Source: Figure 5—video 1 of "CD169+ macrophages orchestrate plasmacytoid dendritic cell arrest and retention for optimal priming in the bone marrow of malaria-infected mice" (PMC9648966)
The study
The authors use two-photon intravital microscopy of the tibial bone marrow in living, anaesthetised mice to follow pDCs and CD169+ macrophages, with or without blood-stage infection by the lethal parasite Plasmodium yoelii YM (Py YM), and test which cells and sensing pathways affect pDC behaviour.

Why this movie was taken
It tests the role of the innate sensor STING. Both panels show Sting1 Gt/Gt (STING-deficient) PTCRA-EGFP reporter mice. Left: uninfected. Right: 36 h after Py YM infection. Green: EGFP in pDCs. Red: CD169+ macrophages, labelled by intravenous anti-CD169-PE antibody 16 h before imaging; many red-channel cells look orange to yellow on screen. Each frame is an extended-focus view of a z-stack (per the methods, 5 µm slices over 50 µm). Each panel has its own clock (h:mm:ss plus fractions), running from 0 to about 25 min 50 s. Scale bars 40 µm. There is no STING-sufficient control in this movie.

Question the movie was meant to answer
Without STING, how do pDCs move and how are they arranged in the marrow, and does this differ between uninfected and infected mice?

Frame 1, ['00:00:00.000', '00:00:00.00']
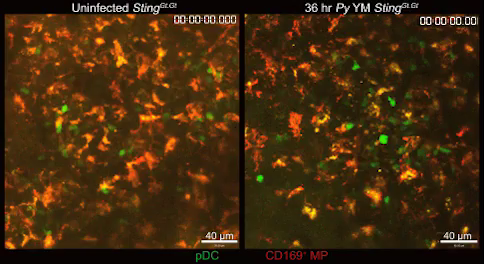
The marrow parenchyma here holds two partners in innate defence: pDCs, which carry the EGFP reporter, and resident CD169+ macrophages, whose branched bodies form a network between blood-forming cells. pDCs develop in marrow and can release large amounts of type I interferon when TLR7 detects nucleic acid. Macrophages take up infected red cells and debris; in earlier work on this infection, STING signalling in macrophages helped license pDCs to make interferon. STING normally relays cytosolic DNA sensing, through cGAMP, to TBK1 and IRF3. The Gt allele removes that relay in every cell, so the movie asks how pDCs behave without it, but not which cell type needs it.

In the uninfected marrow, small, compact pDCs are scattered singly or in twos and threes among abundant macrophages. At 36 h of infection, pDCs are still present without STING: a few bright ones stand apart, and dimmer ones gather loosely on one side of the field. Macrophages there look patchier and more granular, perhaps from infection, though uneven antibody labelling or a different marrow region could explain it. Several pDCs lie against macrophages, but a projection through depth cannot prove contact. Motility cannot be judged yet.

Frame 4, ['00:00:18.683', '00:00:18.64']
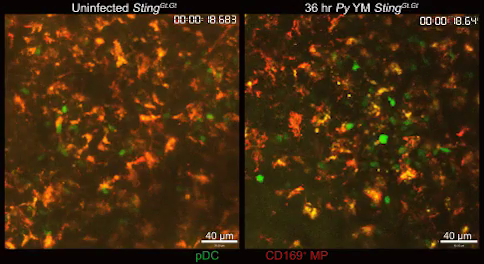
Neither pDCs nor macrophages visibly change position over these roughly 19 seconds, in uninfected or infected marrow. Each recognisable pDC keeps its place beside the same macrophages, and the macrophage network holds its form, as expected of anchored resident cells. This does not yet show that pDCs are arrested without STING: a leukocyte crawling at 5 µm/min, a plausible pace in tissue, would cover only about 1.5 µm, a fraction of its own diameter. Sustained crawling, local probing and true arrest would look nearly alike so far.

In the uninfected marrow, pDCs and macrophages fade together, so this is probably a shift in focus or illumination rather than loss of EGFP.

In the infected marrow, a few tiny bright specks lie in different places from before while the cells around them stay put. They are too small to be whole pDCs and could be drifting debris or detector noise, so they say nothing reliable about macrophage uptake.

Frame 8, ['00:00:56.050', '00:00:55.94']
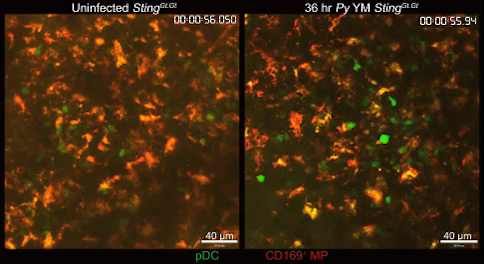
Most pDCs hold their places without STING over these 37 seconds, in both uninfected and infected marrow. In the infected marrow, the brightest pDC, the one pressed beside a macrophage, and their neighbours shift together by only about a micrometre, along with the macrophages, so this is tissue drift rather than crawling. One pDC keeps a short tapered extension on the same side; a polarised cell can look like this, but its body has not advanced, so the shape is not evidence of migration.

The exception is a bright, spindle-shaped EGFP profile at the edge of the loose pDC group, which is lost within the first 19 seconds while dimmer pDCs beside it remain. It may be a pDC moving out of the imaged depth, or carried through a sinusoid. However, nearby macrophages dim at the same step, so a local depth shift is at least as likely. Sustained slow crawling still cannot be excluded: at 5 µm/min a cell would cover about 3 µm.

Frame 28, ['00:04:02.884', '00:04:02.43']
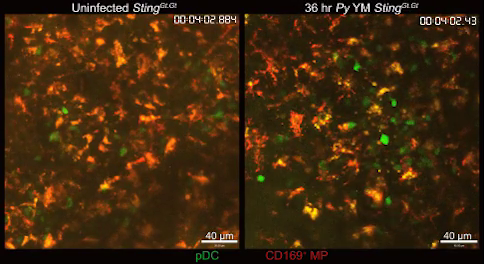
Without STING, two pDCs in the uninfected marrow have begun to crawl, while the brightest pDCs in the infected marrow stay in place. By the central macrophages, a pDC that lay along a macrophage's lower flank moves about 10 µm off it, mostly between 1:50 and 3:10, and spreads into a broad, dim body. Near the far edge, another keeps its place for three minutes, then stretches and shifts several micrometres within the last minute. Paces near 7–8 µm/min suit amoeboid crawling driven by actin and myosin. Other pDCs there hold still, including a compact one at the central macrophages, so rest and movement coexist in this tissue.

In the infected marrow, the bright pDCs remodel their surface without travelling. Over about three minutes, the tapered pDC draws in its extension and rounds up, its centre shifting only about 2 µm while the macrophages beside it hold still. The brightest pDC goes from rounded to angular on the same spot. Actin turnover at the cortex probably drives both changes. The pDC against a macrophage keeps its place, consistent with retention but not proof of adhesion. Steady crawling at 5 µm/min would have carried a cell about 15 µm, which none of these did.

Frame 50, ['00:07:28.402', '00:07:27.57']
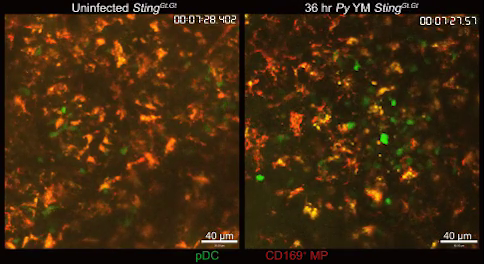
Without STING, pDCs in the uninfected marrow travel between and around macrophages. One dim pDC leaves the margin of a lower macrophage cluster and crawls along it for about 23 µm in 3.4 minutes, stretched in the direction of travel. Its pace, near 7 µm/min, is plausible for amoeboid migration driven by actin and myosin. The far-edge pDC goes a further 11 µm in about two minutes, then dims and stops. By the central macrophages, the spread pDC stretches a long profile beneath its macrophage without net travel, while its compact neighbour stays put. Another pDC between macrophages also keeps its place, so not every pDC here is moving.

In the infected marrow, the brightest pDCs remain rooted. One has a thin, curved process that lengthens and is partly drawn back with its body in place, which looks like probing; another briefly grows a small extension before becoming compact. The pDC against a macrophage keeps its partner. A dimmer pDC in the loose group brightens and shifts about 3 µm.

Several pDCs travel in the uninfected marrow and none of the bright ones does in the infected marrow, which suggests restraint during infection. One field of each cannot establish it, nor can this movie assign it to STING.

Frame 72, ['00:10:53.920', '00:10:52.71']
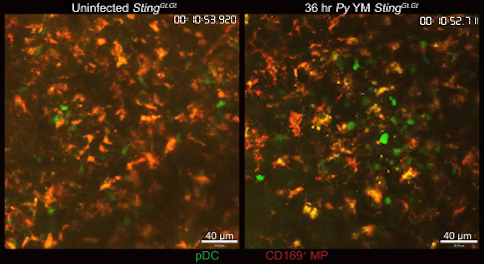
Without STING, a pDC in the uninfected marrow appears to pass across a macrophage and come out on its other side. The stretched pDC beneath the central macrophage pulls itself up against that cell by 8:24, overlaps it near 9:20 to 9:39 and appears beyond it by about 10:35, a net 16 µm. If this is one cell, it is squeezing over or under the macrophage; the projection cannot show which. Its compact neighbour stays on the spot and flattens into a cup. The far-edge pDC brightens again within about 3 µm of where it dimmed, so it has paused, perhaps after changing depth. The pDC that crawled along the lower macrophage cluster also stops and rounds up. By the lower macrophage, a pDC brightens at about 8 minutes, then stretches away from it as a thin profile.

In the infected marrow, the bright pDCs are still confined rather than immobile. Over nearly 11 minutes they have stayed within a few micrometres of their starting places, although steady crawling at 5 µm/min would carry a cell about 55 µm. The brightest goes from blocky to tapered, and the probing pDC again shows a thin process, its body fixed. Repeated cortical actin remodelling without net traction probably explains this. The pDC against a macrophage keeps its partner.

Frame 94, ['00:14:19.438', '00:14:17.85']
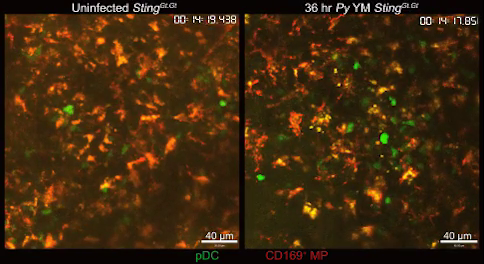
Without STING, one pDC in the uninfected marrow reaches another and the two press together. The pDC that crossed the central macrophage creeps along its flank and meets its stationary neighbour at about 12:08, so their EGFP forms one bright arc over the macrophage. The arc then shortens into a compact body by 14:19, at the neighbour's place. Because both cells can be followed up to the meeting, this is more likely two pDCs overlapping than one cell contracting its rear. Such meetings could let pDCs exchange signals, though nothing here reports that. By the lower macrophage, a pDC that had stretched about 18 µm away draws back and sits compactly against it by about 13:00, as if probing from an anchor. The bright pDC at the far edge rounds up and stays put, as does the one at the lower cluster apart from shape changes and short shifts.

In the infected marrow, the brightest pDCs keep their places past 14 minutes, changing only in outline. One dimmer pDC of the loose group has crept about 8 µm toward the brightest since 5:36, roughly 1 µm/min, so restraint is not total. Movement in the uninfected marrow shows that STING loss does not abolish pDC motility.

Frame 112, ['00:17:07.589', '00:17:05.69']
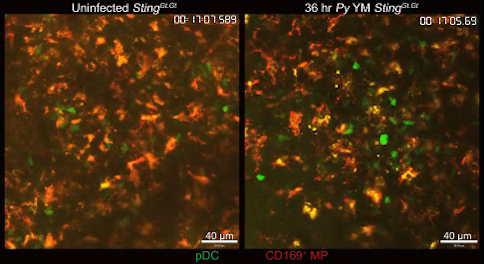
Without STING, pDCs in the uninfected marrow alternate between pausing and creeping. The far-edge pDC, which had rounded up and stopped, advances gradually by about 6 µm while the macrophage beside it holds still, so the earlier halt was a pause. Its pace, about 2–2.5 µm/min, suggests slow actin-driven crawling, although it also dims and may be moving in depth. By the central macrophages, the two overlapping pDCs draw apart: a bright one remains near the original spot, stretched, while dimmer EGFP spreads back across the macrophage. Their close association therefore lasted only a few minutes. By the lower macrophage, the compact pDC merges into the macrophage's profile, leaving EGFP signal over that cell rather than beside it. It may have climbed over the macrophage or changed depth; the projection cannot show uptake.

In the infected marrow, the bright pDCs stay confined past 17 minutes. One sharpens into a pointed shape. The pDC pressed against its macrophage slides about 4 µm along that cell's flank without leaving it, so adhesion, if present, allows local gliding. Cortical remodelling thus continues with little displacement. The difference between conditions persists in these fields, but STING's contribution remains untested here.

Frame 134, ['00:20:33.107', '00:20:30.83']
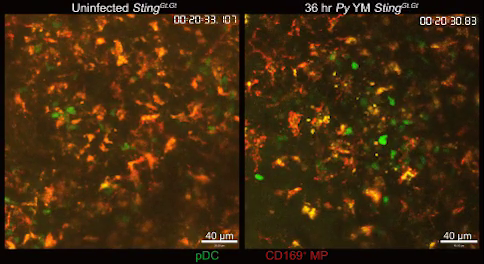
Without STING, the infected marrow's bright pDCs remain confined past 20 minutes while reshaping their surfaces. The brightest turns from a blocky oval into a notched, heart-like outline on the same spot, and another pDC near the loose group draws out a short tapered tail over roughly the last two minutes without moving its body. Their slight common shift is shared by macrophages, so it is tissue drift. The pDC against a macrophage keeps its partner. Cortical actin probably drives the shape changes, with traction too weak or too brief to carry the cells away.

In the uninfected marrow, the far-edge pDC turns back and sets off again. After its slow advance it reverses, elongates at about 18:40 to 19:20, and moves roughly 12 µm toward a neighbouring macrophage by 20:33, dimming on the way. The path can be followed step by step, so this is crawling, probably with a change of depth that accounts for the fading. By the central macrophages, the two pDCs that had overlapped are now distinct compact bodies on either side of a macrophage, with fainter EGFP nearby. Both cells regained a rounded form after parting, so their contact left no lasting join.

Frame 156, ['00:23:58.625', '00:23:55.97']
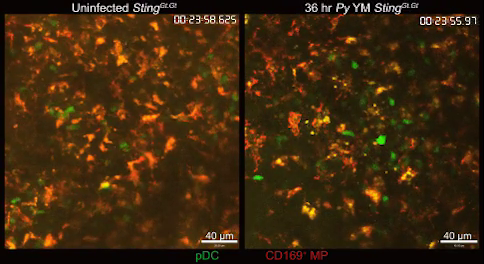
Without STING, the pDC pressed against a macrophage in the infected marrow flattens and elongates but keeps its partner. It goes from compact to wedge-shaped within about 1.5 minutes, then holds a lens-like form beneath the macrophage, its centre shifting only about 3 µm. Polarisation or spreading through actin remodelling could explain this; without net travel, it is not evidence of departure. Elsewhere, the brightest pDC loses its notch and becomes angular, and the tailed one becomes more compact, both in place. Confinement with active reshaping therefore lasts to nearly 24 minutes.

In the uninfected marrow, the separate pDC bodies by the central macrophages come to look like an irregular, partly joined cluster while the macrophages stay fixed, which fits local crowding and repositioning. Lower down, EGFP strengthens over one macrophage and persists. A pDC may have moved over it or changed depth; the projection cannot show contact or uptake. The difference in pDC movement persists, but STING's role remains untested without a STING-sufficient control.

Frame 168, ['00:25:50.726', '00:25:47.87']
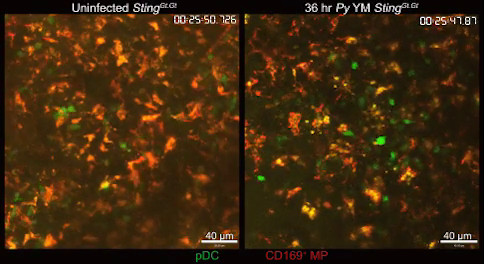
Without STING, a pDC standing apart from the loose group in the infected marrow contracts from an elongated to a compact form over nearly two minutes. Its trailing end draws in while its front barely advances, moving its centre about 3 µm as the macrophages stay fixed. Actomyosin contraction at the rear probably explains this small step, which brings the cell back to where it began the movie, so confinement does not mean these cells cannot generate force. The brightest pDC and the one against a macrophage hold their places to the end.

In the uninfected marrow, the pDC on one side of the central macrophage slides across it toward its neighbour, so their EGFP adjoins again at the end. The neighbour scarcely moves. EGFP persists over the lower macrophage.

Over nearly 26 minutes, the bright infected-marrow pDCs reshape but travel little, while some uninfected-marrow pDCs cross tens of micrometres and others stay within several micrometres. The contrast lies in the share of pDCs that travel, not in every cell. With one field per condition and no STING-sufficient control, this suggests that infection can restrain pDCs without STING, but does not establish it.

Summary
Marrow pDCs sit among CD169+ macrophages that can take up infected cells and, in earlier work, used STING to help license pDC interferon (PMC5085251). Here every cell lacks functional STING. The macrophage network stays largely fixed in both marrows, giving landmarks for pDC movement. In the first minute, too little time passes to judge motility.

In uninfected marrow, some pDCs move in bouts. One crawls about 23 µm along a macrophage cluster from 4:03 to 7:28. A far-edge pDC moves about 20 µm between 3:06 and 6:13, pauses, creeps about 6 µm by 17:08, then moves another 12 µm by 20:33. A third appears to pass across a macrophage, meets a stationary neighbour at about 12:08, overlaps it and parts again. Other pDCs there stay within several micrometres, and many fade with depth.

In infected marrow, the brightest pDCs stay within a few micrometres of their starting places for nearly 26 minutes. They remodel their outlines, probably through cortical actin. The macrophage-associated pDC slides about 8 µm along its partner, and one pDC of the loose group creeps 8–10 µm, both slowly.

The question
The movie answers this partly. Without STING, uninfected-marrow pDCs include crawlers that pause and regroup around macrophages, as well as stationary cells. Infected-marrow pDCs are mostly confined but not rigid, several beside macrophages and many in a loose group already present at 0:00. Ten minutes on, an EGFP profile lies within 5 µm of about three quarters of the original positions in infected marrow, but under two fifths in uninfected marrow; fading lowers the second figure. The frames at 0:00, 4:02, 10:53, 20:31 and 25:48 show confinement best; 3:06 to 7:28 and 8:24 to 20:33 show uninfected movement. Infection therefore appears to restrain pDCs without needing STING. The study's STING-sufficient companion movie, measured the same way, shows the same direction of difference: about 40% in uninfected and 60% in infected marrow. Confidence is limited: there is one field per condition, bright cells are easiest to follow, and depth is collapsed. This movie alone cannot show whether STING alters the strength of confinement or clustering.

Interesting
1. Infected-marrow pDCs change shape without travelling. They may be adhering or probing locally while their contractile machinery still works. I am confident of the shape changes, but not of the cause. Imaging F-actin in pDCs while blocking candidate integrins would test whether adhesion holds them.

2. In uninfected marrow, EGFP lies by the same lower macrophage at 0:00, fades by about 5 minutes and returns at about 8 minutes. The profile stretches some 18 µm away until 11:49, draws back by about 13:00, then overlaps the macrophage to the end, with varying strength. This macrophage may be an anchor or a site pDCs revisit, or one cell may change depth. Confidence is moderate for the reach and return, low for identity. Photoconverting single pDCs and inspecting individual slices would separate these.

3. Some infected-marrow macrophages already carry rounded, bright granules at 0:00. Across the field these do not become more numerous, but one ring-shaped macrophage becomes clumped, with round bodies apart from it by 10:53 and still at 25:48. It could be dying and shedding labelled debris, as proposed for marrow macrophages in this infection (PMC5085251), carrying autofluorescent phagocytic cargo, or suffering imaging damage. Confidence in the change is moderate, and low for its meaning. A death reporter, unlabelled infected marrow and lower laser power would distinguish them.

